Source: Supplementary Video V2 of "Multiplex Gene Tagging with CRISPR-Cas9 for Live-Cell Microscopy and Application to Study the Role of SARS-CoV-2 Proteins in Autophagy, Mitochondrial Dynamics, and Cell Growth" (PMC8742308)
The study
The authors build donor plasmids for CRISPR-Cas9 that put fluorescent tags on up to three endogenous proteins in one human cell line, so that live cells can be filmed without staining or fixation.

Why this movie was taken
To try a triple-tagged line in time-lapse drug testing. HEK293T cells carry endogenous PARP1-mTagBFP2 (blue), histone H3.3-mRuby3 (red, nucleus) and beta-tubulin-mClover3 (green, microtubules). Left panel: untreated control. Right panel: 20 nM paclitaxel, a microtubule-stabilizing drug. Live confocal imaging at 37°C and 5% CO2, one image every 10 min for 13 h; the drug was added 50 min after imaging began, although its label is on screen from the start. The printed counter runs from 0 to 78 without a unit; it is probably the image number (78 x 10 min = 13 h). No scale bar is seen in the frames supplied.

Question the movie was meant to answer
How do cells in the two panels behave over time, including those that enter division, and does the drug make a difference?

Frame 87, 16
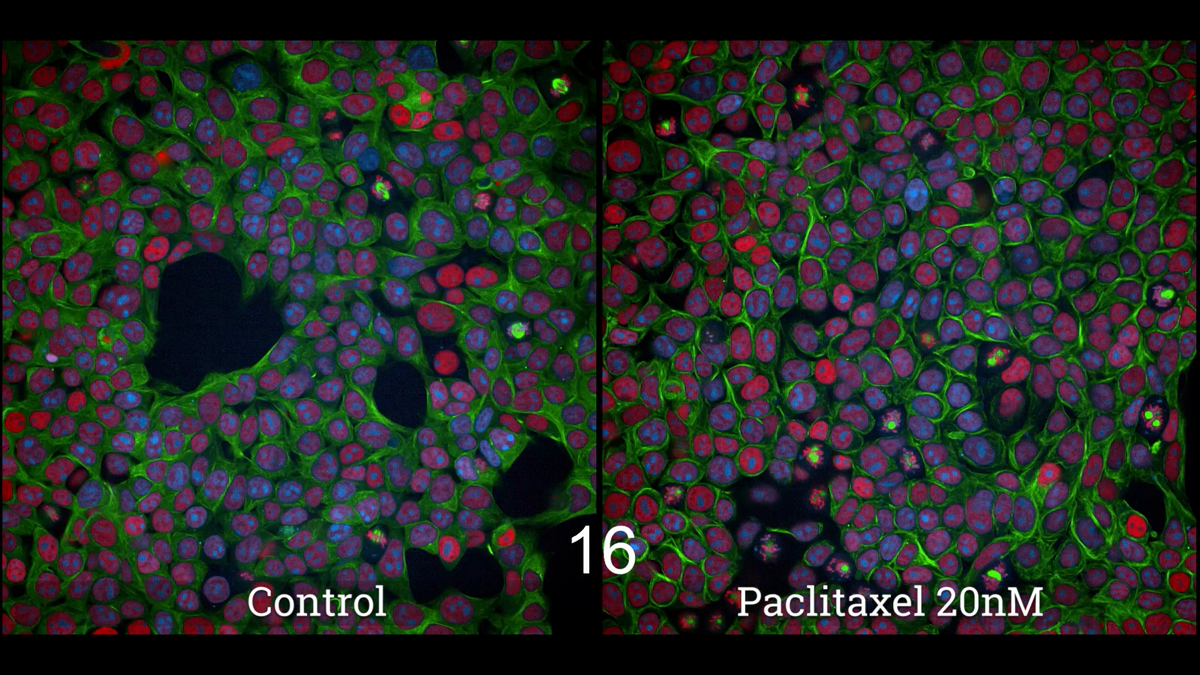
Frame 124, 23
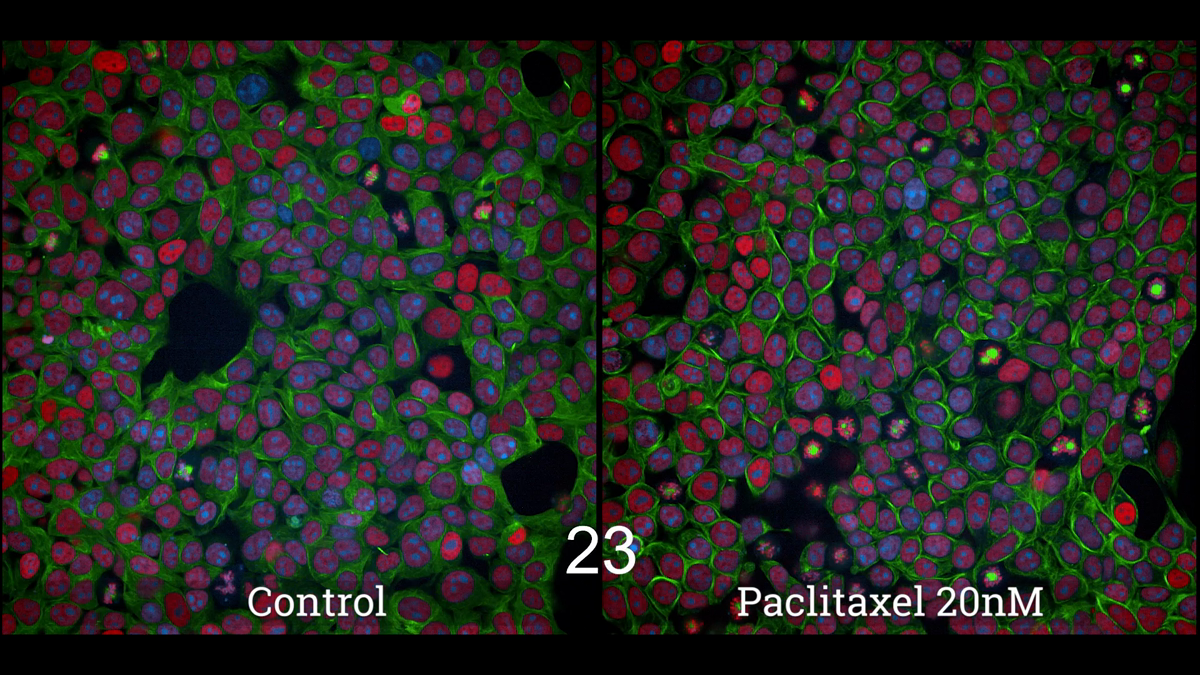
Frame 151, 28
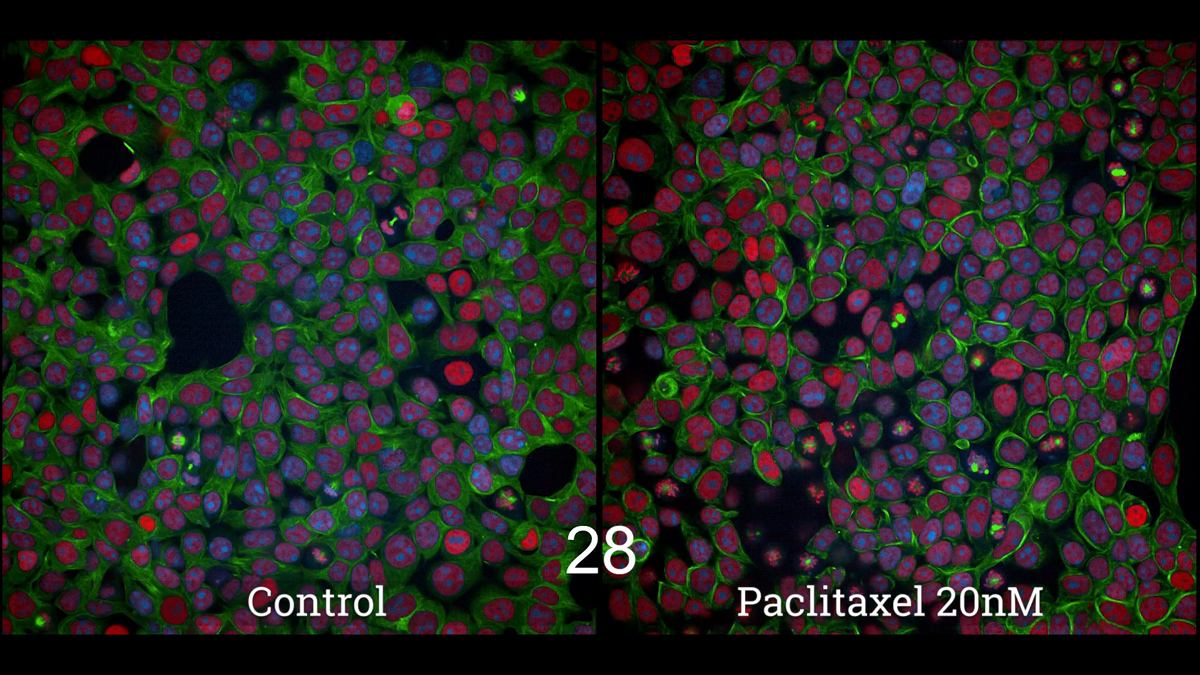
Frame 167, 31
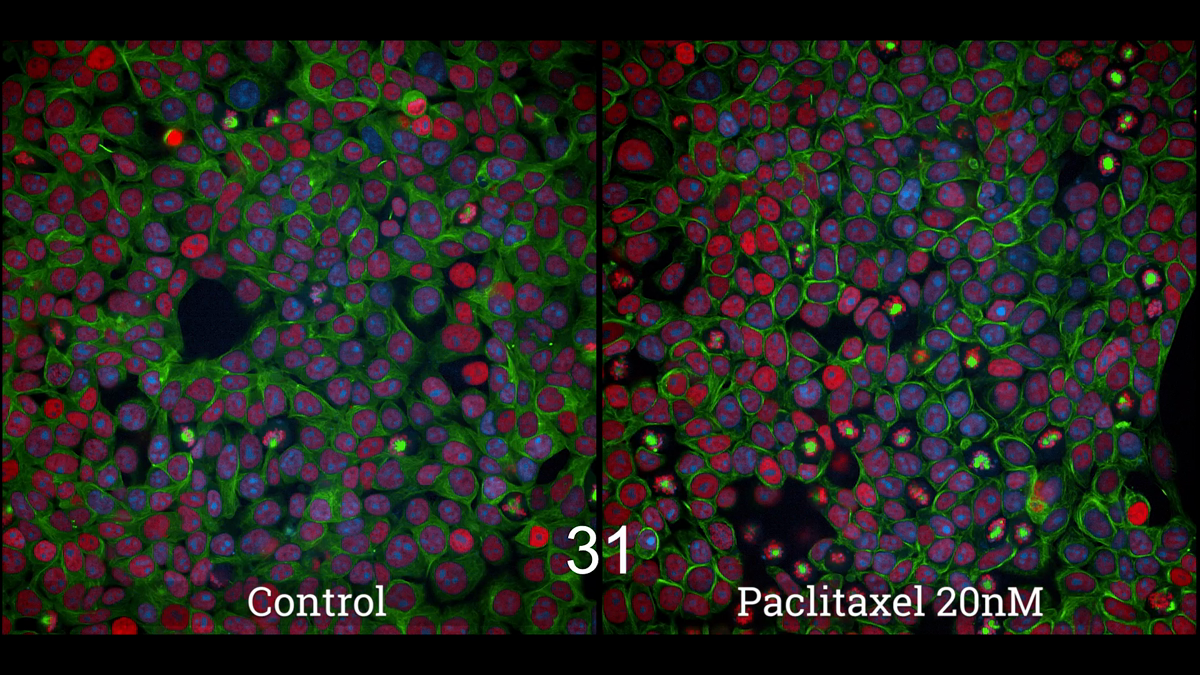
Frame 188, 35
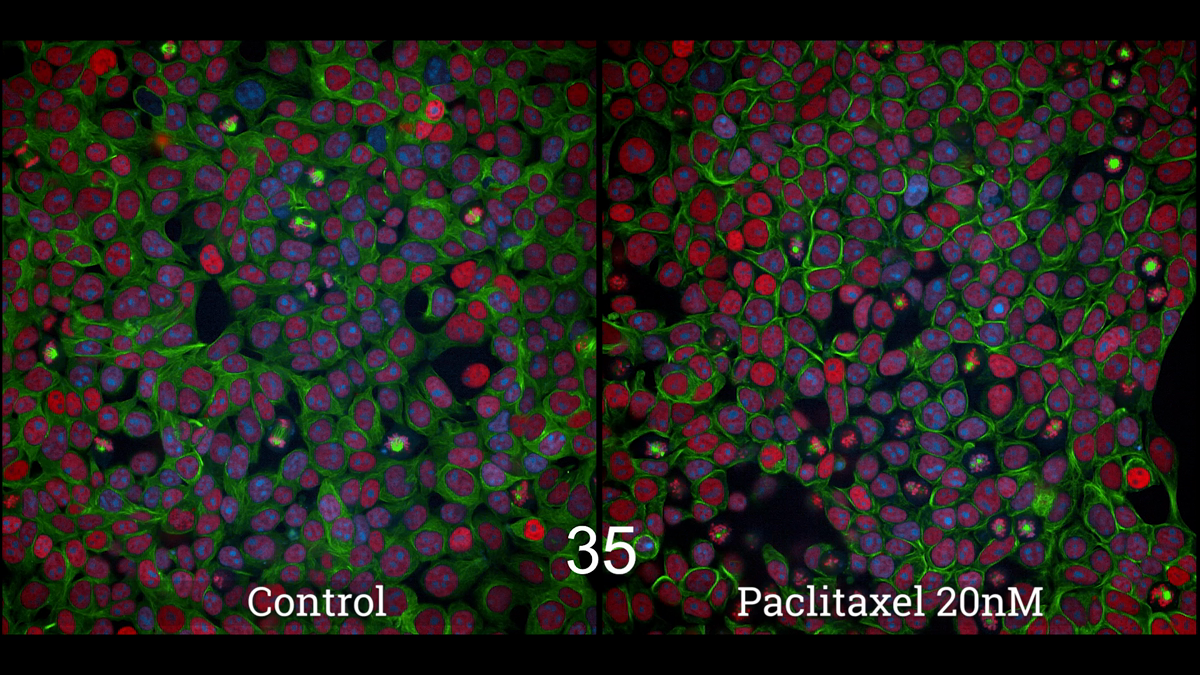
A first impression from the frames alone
The arrested pool looks too small for the number of cells that should have entered mitosis. By-eye counts in the notes give about 10-15 condensed or dividing control cells at any time, and followed control cells usually take about 20-100 min. In steady state, 12 cells lasting 20-100 min means about 7-36 entries per hour, or roughly 85-430 over 12 h. The treated pool grows only from about 16 to about 60, a net gain near 44, and only seven or so late exits were followed. If treated cells keep entering at the control rate, many entrants are missing. They may exit or slip unnoticed, leave the optical section, detach, or enter less often because the drug slows G2. This weakens the simple account in the notes that most entrants are held. The calculation is inference from rough counts, and a few abnormally long control mitoses would make the real entry rate lower.

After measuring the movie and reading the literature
Paclitaxel-treated cells enter division about as often
Counted cell by cell in one field each, about 82 drug-treated and 81 untreated cells start dividing in 12 hours, and 56 of the 82 treated ones still look stuck at the end, so the arrested crowd is not surprisingly small, although many of the earliest entrants could not be followed to the end.

The first reader worried that the treated sheet holds too few arrested cells: if about 12 control cells are mitotic at any time and each takes 20-100 min, up to several hundred should enter in 12 h, yet the treated pool grows by only about 44.

First, the limits. Scoring was unblinded, by one observer, in one optical plane and one field per condition. Twenty of 82 treated entrants could not be followed to a fate, and z-stacks that would settle them are not available.

The pool sizes hold up. The file has 78 distinct images. A detector trained on cells I marked gives about 13 control mitotic objects throughout, and about 15 rising to 58 in the treated panel.

The upper entry estimate does not hold. I scored each nucleus passing through prophase into condensed chromosomes on time strips. After removing duplicates there are about 81 control and 82 treated entries in 12 h: ratio 1.01, interval 0.74-1.39. Most control cells take 40-80 min from nuclear breakdown to anaphase and a few remain for hours, so 20 min is the wrong divisor. Treated entries run lower in the first 6 h (37 vs 50) and higher in the last (45 vs 32); neither difference is clear, and a modest early delay is not excluded.

Of the 82 treated entrants, 56 are judged still condensed at or near the end, 53 of them detected automatically in the last three images. Six exit into several or lobed nuclei after about 4.5-8 h. The split by entry time matters: 34 of 36 entrants after image 48 are held, but only 22 of 46 earlier entrants are shown held, with 6 exits and 18 unresolved. Hence the movie shows that arrest usually lasts for hours; it does not show that most early entrants stay to the end.

The small net gain is explained by the initial mitotic cells leaving, by some exits, and by cells lost from view; held cells are detected in only 84% of their images. How the unresolved cells divide between slippage and focus loss is untested. The first reader was right that net gain understates entry and that entrants exit or leave the plane; reduced entry is not supported overall.

The paper states only that treated cells fail cytokinesis, with one still in Fig. 3B and no kinetics in the passages read; supplement files S4-S6 contain nothing on it. Arrest followed by slow slippage is established. Light can lengthen mitosis, a possible, untested reason for the long control cells. Paclitaxel cannot be replicated in the other movies.

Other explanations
1. Drug reduces entry: about 10%. Against: 82 vs 81 in total; 45 vs 32 in the last 6 h. For: 37 vs 50 in the first 6 h (interval 0.47-1.15), bin of 6 vs 22 in images 30-41, starting-count ratio 0.87. The interval 0.74-1.39 allows up to about a quarter fewer.
2. Substantial unnoticed slippage among early entrants: about 25% that it exceeds one third of them. For: 6 certain exits, all among the 46 entrants before image 48, with 18 of these 46 unresolved and several ambiguous (72, 116, 138, 152). Against: many unresolved cells were condensed for hours before loss, and losses at the frame edge or under the caption (66, 94, 96, 111, 165) say nothing about exit. Compatible with the main explanation.
3. Focus loss or detachment as the main reason for missing cells: about 30% of the unresolved 20 cannot be split between this and slippage. For: held cells go undetected in 16% of images; 193 drifts into a gap.
4. Long control mitoses inflate the control count: true for some cells and part of the overestimate; light stress possible, not tested.

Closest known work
Nearest opened: PMC3006339 (passages): prolonged mitotic arrest ends in death or slippage after slow cyclin B1 loss. Same: long arrest, late and variable exit. Differs: kinesin-5 inhibitor, other lines, no entry-rate comparison in the passages read. Left as new: only the counts for this movie.
PMC10602348 (opened, a check, passages): high-dose microtubule poisons arrest mitosis, low clinically relevant doses give multipolar division without arrest. Same: several asters early; differs: most entrants here are held for hours.
PMC10620154 (opened, a check, passages): fluorescence excitation prolongs mitosis and, as cited there, blue light can inhibit entry. No drug.
PMC2377125 (abstract opening only): taxol 1-20 nM in lymphoma lines.
PMC7893169 (abstract opening only): paclitaxel arrest and slippage tracked over 3 days.

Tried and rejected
Raw automatic track starts as entries (138 control, 205 treated, at least 2 images, from image 6): rejected because focus flicker fragments treated tracks and the detector marks daughters and false objects. First detector replaced after marking two more images. Checks stopped on errors or time and were redone. A yellow-blob detector on V1 picked up caption text, so no V1 rate is quoted. Nuclear blob counts (control 371 to 482, treated 430 to 444) are rough and migration is uncontrolled. My first summary quoted 68% held without splitting by entry time; the split shows this leans on late entrants, so I narrowed the claim.

